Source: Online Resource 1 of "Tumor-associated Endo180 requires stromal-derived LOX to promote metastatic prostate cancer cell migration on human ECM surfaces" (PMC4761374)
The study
The authors film human metastatic prostate cancer cell lines (PC3, VCaP, DU145) moving on different surfaces: tissue culture plastic, rat-tail type I collagen, and cell-free matrix laid down by human fibroblasts or bone osteoblasts. They also test the roles of the collagen receptor Endo180 and of the collagen-crosslinking enzyme LOX in this movement.

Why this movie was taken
It is the plastic condition for PC3 cells, a line derived from a bone metastasis in a lumbar vertebra. The cells are parental PC3, seeded sparsely in a 96-well plate and allowed to adhere before filming at 37 °C and 5% CO2. The image is a single grey transmitted-light panel; no fluorescent marker is shown. The caption gives 2 frames per hour for 24 h, played at 6 frames per second, but this file has only 22 frames, so the real interval between its frames is uncertain. No clock or scale bar is visible.

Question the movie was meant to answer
What shapes do PC3 cells take on plastic, and how do they move, alone or together, over the filming period?

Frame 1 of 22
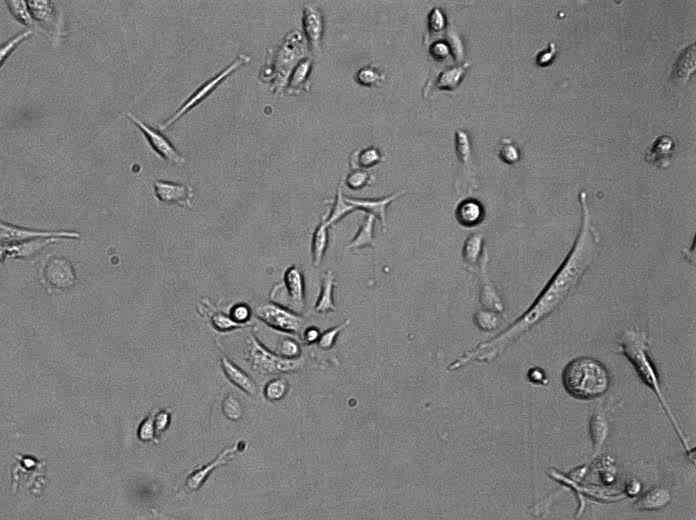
These PC3 cells have adhered to bare plastic and have already taken on very different shapes, a mix expected of a line with loose epithelial character. In other work, PC3 cells lack androgen receptor and have weak, uneven cadherin junctions, so single cells can leave their neighbours easily. On plastic they probably grip serum proteins such as fibronectin and vitronectin through integrins. Actin then pushes a lamella forward while myosin contracts the body and retracts the tail. With no collagen or cell-laid matrix supplied, this film is a baseline for how shape and movement depend on the surface.

Many cells are spindle-shaped, with two tapered ends or one broad ruffled end and a long thin tail, which suggests a front-rear axis, though one frame cannot show direction. Others are small and compact, or branched with several protrusions. A loose cluster touches through processes and edges without forming a tight epithelial sheet. One huge crescent-shaped cell and a large rounded one dwarf the rest and may be polyploid giants, known in PC3 cultures. Thick, highly refractile spheres are weakly attached cells that could be dividing, not yet spread, or dying; later frames should help separate these.

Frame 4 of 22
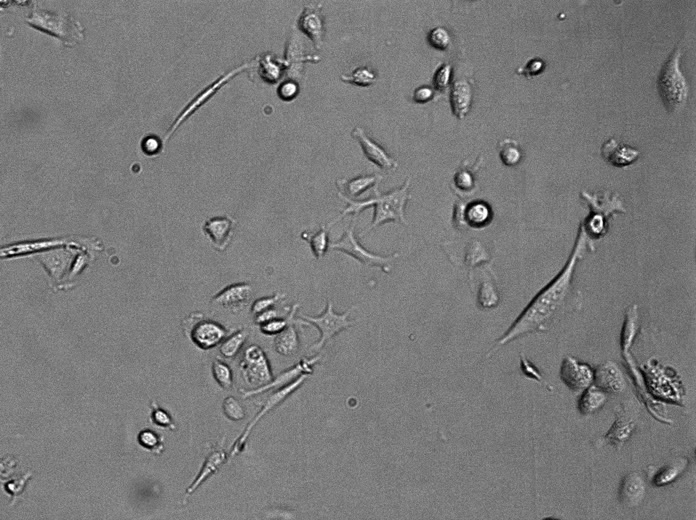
The PC3 cells are migrating by a mesenchymal stretch-and-release cycle, and some are probably dividing. The giant crescent cell stays anchored at both ends and thins until frame 3. By frame 4 its long lower arm has pulled in, while its body stays almost where it was. Slow traction followed by sudden release suggests that actomyosin tension broke the adhesions at that end. A small refractile cell with a vacuole-like spot now sits on the opposite tip, and much of the ruffled fan there is probably its lamella; its arrival falls between frames.

The large sphere is probably a mitotic cell. It narrows and becomes more refractile by frame 3, as a cell does when it rounds up, and holds a branched internal band, possibly condensed chromosomes. In frame 4 three touching cells stand at the same spot. This suggests a tripolar division of a polyploid cell, although the split itself falls between frames and neighbours could have joined. In the cluster, a sphere becomes a tight doublet by frame 3, probably cytokinesis, and beside the long oblique spindle at upper left a short spindle rounds into a sphere in frame 4.

Cells in the cluster keep swapping neighbours, so their contacts are transient and movement looks individual rather than collective.

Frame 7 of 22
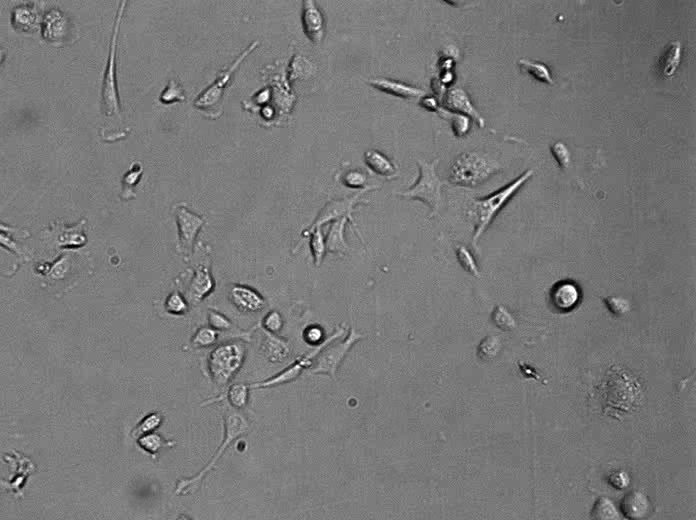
The PC3 cells are cycling between spread, migrating and rounded states, and the giant cell now probably enters mitosis. It is still a long spindle in frame 6, then draws in both arms and becomes a thick sphere in frame 7 on the spot where its body lay, as when focal adhesions disassemble and cortical myosin tension rises. Detachment or death remains possible until it splits. The small vacuolated neighbour has left its tip and migrates away on its own lamella.

One division is clearer. The sphere beside the oblique upper-left spindle becomes a doublet in frame 5, and two cells flatten and move apart by frames 6–7, so the likely daughters disperse rather than stay joined. Another sphere seems to respread as one broad cell, so rounding need not yield daughters.

The supposed tripolar trio ends differently. In frame 5 one broad, thin, granular cell lies where the three cells touched, no three matching cells are seen nearby, and the broad cell stays there through frame 7. Re-fusion after failed cytokinesis is therefore the likelier reading, and it would leave one giant, probably multinucleate cell; departure of all three between frames is not excluded. In other cancer lines, failed cytokinesis and cell fusion also yield polyploid cells that are prone to multipolar division (PMC6721694).

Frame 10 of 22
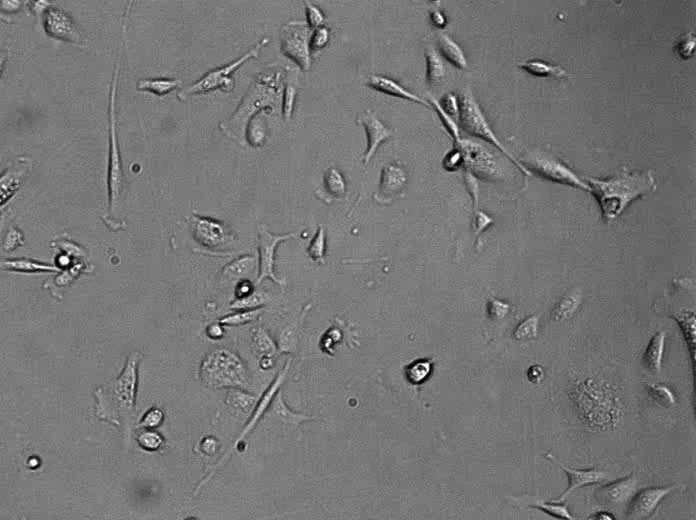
The PC3 cells keep migrating mainly as individuals while continuing to divide, although their contacts now also form a loose chain. A long spindle that came in from the upper edge gives the clearest evidence of direction: its small lamella advances in every frame, by about one and a half rounded-cell diameters each time, and the body follows, while the tail draws out into a thin thread that runs beyond the field. Protrusion and traction are therefore outrunning rear release, probably because old adhesions turn over slowly.

Near the top, an oval cell rounds up by frame 9 and two small touching cells replace it in frame 10, a likely division. The lower-left pair stays together throughout, so close partners need not disperse quickly. A small dark cell near the giant, fixed in place since the start, shrinks to a sphere in frame 9 and does not respread; it is probably dying.

The giant's fate is uncertain. In frame 8 a smaller sphere sits against a broad cell at its site, with another ruffled refractile cell close by, and two large touching cells appear nearby in frame 9. Some could be its daughters, but the gap is too large to prove it. By frame 10, two large cells there line up end to end with the upper-right cluster, the outer one ruffling outward. This may be contact guidance or chance encounter, not yet collective migration.

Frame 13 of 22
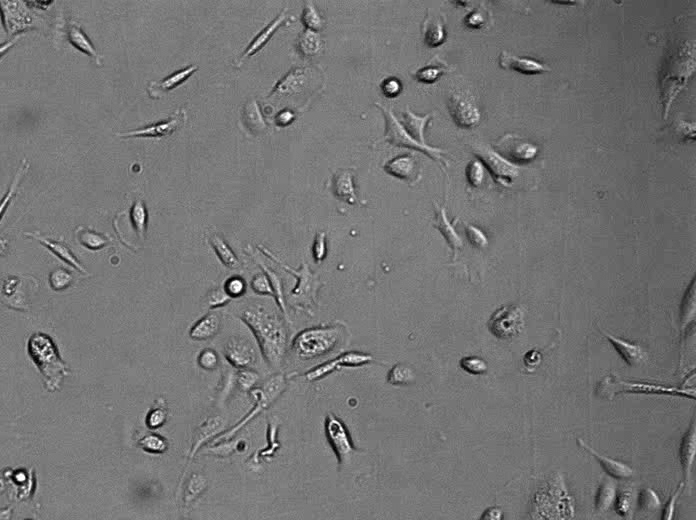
The PC3 cells complete the migration cycle that earlier frames caught half-finished, and they mostly do so alone. The spindle that came in from the upper edge, last seen towing a long thread, has pulled its rear into view by frame 11 and lies stretched between two blunt ends without a broad lamella. By frame 12 both arms have shortened and the cell is compact, and its body moves on behind a new thin, curved lamella through frame 13. Its rear adhesions were therefore slow to release rather than permanent, and actomyosin contraction probably finished the step while protrusion paused.

The end-to-end chain was a transient alignment, not the start of collective migration. Its outer cell detaches behind a broad ruffle in frame 11 and has probably reached the right edge by frame 12. A granular cell with a dark vacuole-like spot also appears to leave the cluster, following a lamella into open space and staying flat and rounded rather than spindle-shaped. In other work PC3 cells lack α-catenin and pass one another on flat surfaces without stable contacts (PMC3554680), which fits how easily traction parts them here.

Contacts do vary: the lower-left pair still stays together, and the central group persists while its members rearrange. There, a tight refractile doublet in frame 11 gives way to small oval cells in frame 12, a likely division. New spheres there and near the top in frame 13 may be mitotic, but neither has split.

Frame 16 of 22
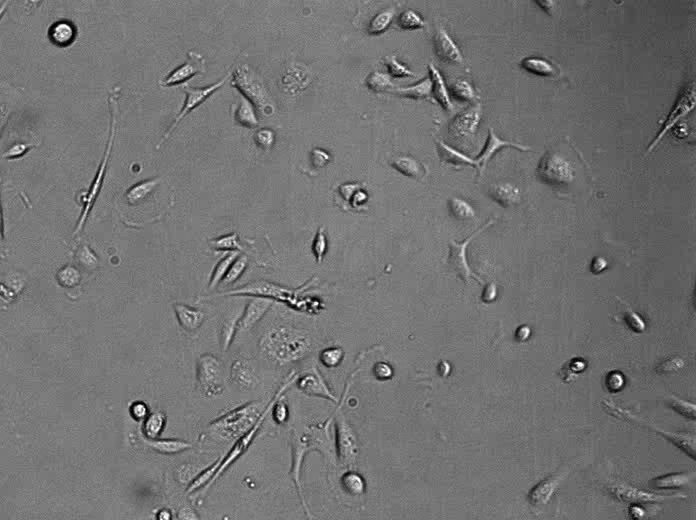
The PC3 cells are switching rapidly between flat, spindle-like and rounded forms, so shape is a passing state rather than a fixed cell type. The granular, vacuolated cell, flat and rounded until now, lengthens from frame 14 and reaches the right edge as a spindle. A small refractile sphere travels on its flank. It is probably the shrunken cell that lay motionless beside its path until frame 13, now stuck to the passing cell, though engulfment cannot be shown.

Below the upper-right cluster, one cell sends a long stalk with a ruffled foot into empty space in frame 14. The stalk is gone by frame 15, and by frame 16 a broad lamella fans out on that side with the body slightly advanced, suggesting exploratory protrusion followed by wider actin spreading.

Near the top, the sphere of frame 13 is replaced in frame 14 by a tight doublet and in frame 15 by two separate cells, a likely division followed by dispersal. Several more spheres, one a tight doublet, appear in open space in frame 15; small separate cells, some trailing thin fibres, lie there in frame 16. Division followed by re-adhesion is possible there too, but individual lineages are lost and at least one sphere stays round. A large upper-left sphere persists undivided through frame 16.

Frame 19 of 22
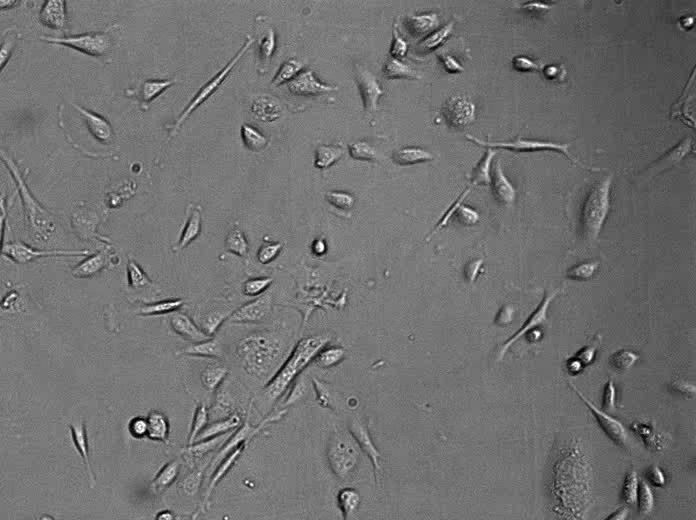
The PC3 cells still migrate singly by stretch and release. The fanned cell below the upper-right cluster turns its broad lamella into a long, wide spindle that lies apart from the cluster through frames 17–19. A different, branched cell nearby stretches into a long, bent thread in frame 17, then is probably the shorter spindle further from the cluster in frames 18–19, as if myosin contraction freed its rear adhesions. Cells left behind form end-to-end and T-shaped contacts that change every frame, so touching does not commit them to moving together.

An upper-right spindle offers one of the better-followed divisions: elongated in frame 17, it is replaced by a tight bright doublet in frame 18 and two separating cells in frame 19, one still rounded. The persistent upper-left sphere gives no visible pair; an oval cell nearby in frame 18 suggests it respread.

The large vacuolated central cell barely moves while smaller neighbours rearrange. A giant, granular flat cell comes back over the lower edge, probably the same one that stood at the site of the supposed tripolar division from frame 5 and slid down to that edge by frames 14–15. If so, it has stayed whole and flat ever since. Large spread area probably means more adhesion and slower travel. A ragged flat patch beside the central cell lies where dark granular lumps were in frame 16; it may be a dying cell or abandoned membrane.

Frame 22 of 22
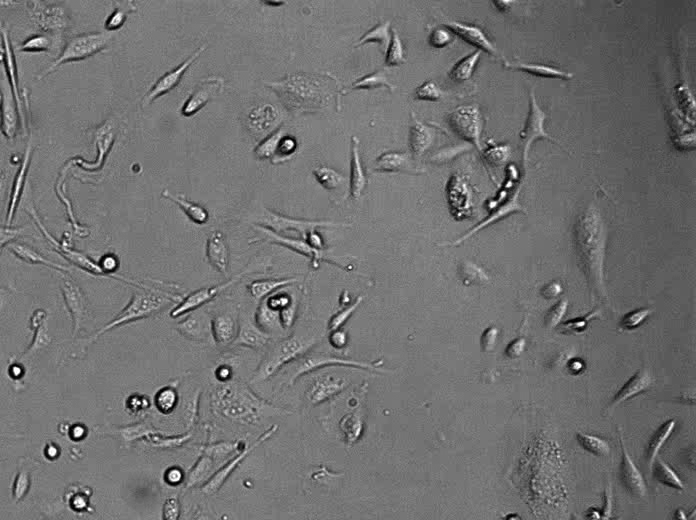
The PC3 cells end the film still migrating, mostly as individuals, while more of them round up. The upper-right division gains support: in frame 20 one likely daughter has respread as a spindle and the other is still round, consistent with adhesions rebuilding at different rates. Tight refractile doublets, including one in the central group in frame 21, suggest that division continues elsewhere, though none is followed to separation.

Not all rounding looks mitotic. The lower-left pair, together since the first frame, stays poorly spread to the end; one partner is now a tight sphere, speckled and lobed by frame 22, while more isolated spheres appear nearby. In open space a single sphere has held its place, unspread, since frame 15. Beside a stretched cell in the upper-right group, a row of bright lobes lies next to a dark, rough-surfaced body. This could be apoptotic blebbing or several rounded cells in contact.

Toward the upper left, a cell keeps a winding tail in frames 21–22, probably slack rather than pulled taut. Long cells overlap into the central group without moving together, and the giant granular cell barely travels. On plastic, shape stays changeable and contacts mostly brief, with a few lasting pairs.

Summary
PC3 cells on plastic cycle between a spread, polarised state and a rounded one. Actin protrusion probably advances the front and myosin contraction frees the rear. The interval is uncertain: 22 frames would span about 10.5 h at the captioned rate, or about 24 h if the full period was sampled.

In frame 1 the cells are already spindle-shaped, compact, branched or giant. The crescent-shaped giant releases one end in frame 4 and rounds into a thick sphere in place by frame 7; its fate was not resolved. A long spindle enters from the upper edge by frame 6, draws out a tail through frame 10, pulls its rear in by frame 11, is compact by frame 12 and then moves on. A chain beside the upper-right cluster in frame 10 comes apart from frame 11. Rounding followed by paired cells suggests division in frames 4–6, 9–10, 13–15 and 17–19. The cell-covered area grows from about 23% to 35% of the field, through division, spreading or arrivals. By frame 22 more refractile spheres and dark, lobed bodies are present, some probably dying. Most contacts form and break, while one lower-left pair lasts throughout and the central group persists with changing members.

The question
PC3 cells on plastic take mixed, interchangeable shapes: spindles, compact ovals, branched cells, broad flat cells, occasional giants and rounded cells. They move mainly as individuals by mesenchymal-looking stretch and release. Frames 6–13 show this best in the spindle from the upper edge, whose front advances about one and a half rounded-cell diameters per frame until frame 10; frames 14–19 show lamellar fanning and elongation near the upper-right cluster. Clusters and end-to-end contacts occur, but frames 10–13 and 17–22 show members rearranging or leaving rather than advancing together. In other work PC3 cells lack α-catenin and pass one another on flat Matrigel-coated surfaces, yet migrate in clusters inside 3D Matrigel (PMC3554680), so moving alone is not their only mode.

The movie answers the shape question clearly and the movement question partly. Many cells change too much between frames for reliable tracking, and speed cannot be calculated without a scale or a sure interval. This film alone cannot show what plastic itself contributes; in the companion film of DU145 on plastic, cells keep flat, cohesive islands, so the loose contacts here probably owe more to the cell line.

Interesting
Giant cells may divide abnormally. The frame-1 sphere with a branched internal band was followed by three touching cells in frame 4, then by one broad, flat, granular cell at the same place in frame 5. That cell can be followed to the lower edge by frames 14–15, and probably the same one is back by frame 18 and still whole in frame 22. This fits multipolar mitosis with failed cytokinesis, though the steps fall between frames. Confidence is low to moderate. H2B and membrane reporters imaged every few minutes would tell.

Rear release may limit travel. The long spindle's tail lagged until frame 11, and another cell kept a winding tail in frames 21–22. The lag is clear, but slow adhesion turnover is a guess of moderate confidence. Paxillin imaging with calpain, FAK or ROCK inhibition could test it.

Dying cells may lie among active ones. A small dark cell shrinks to a sphere by frame 9, lies still to frame 13 and then probably rides on a passing vacuolated cell from frame 14. Dark granular lumps adjoin a stretched cell in frame 16, and lobed bodies adjoin another in frame 22. These could be apoptotic remains being carried or engulfed, or merely touching. Confidence in death is moderate, in engulfment low. A caspase-3/7 reporter and pH-sensitive labelling of dead cells would separate these.

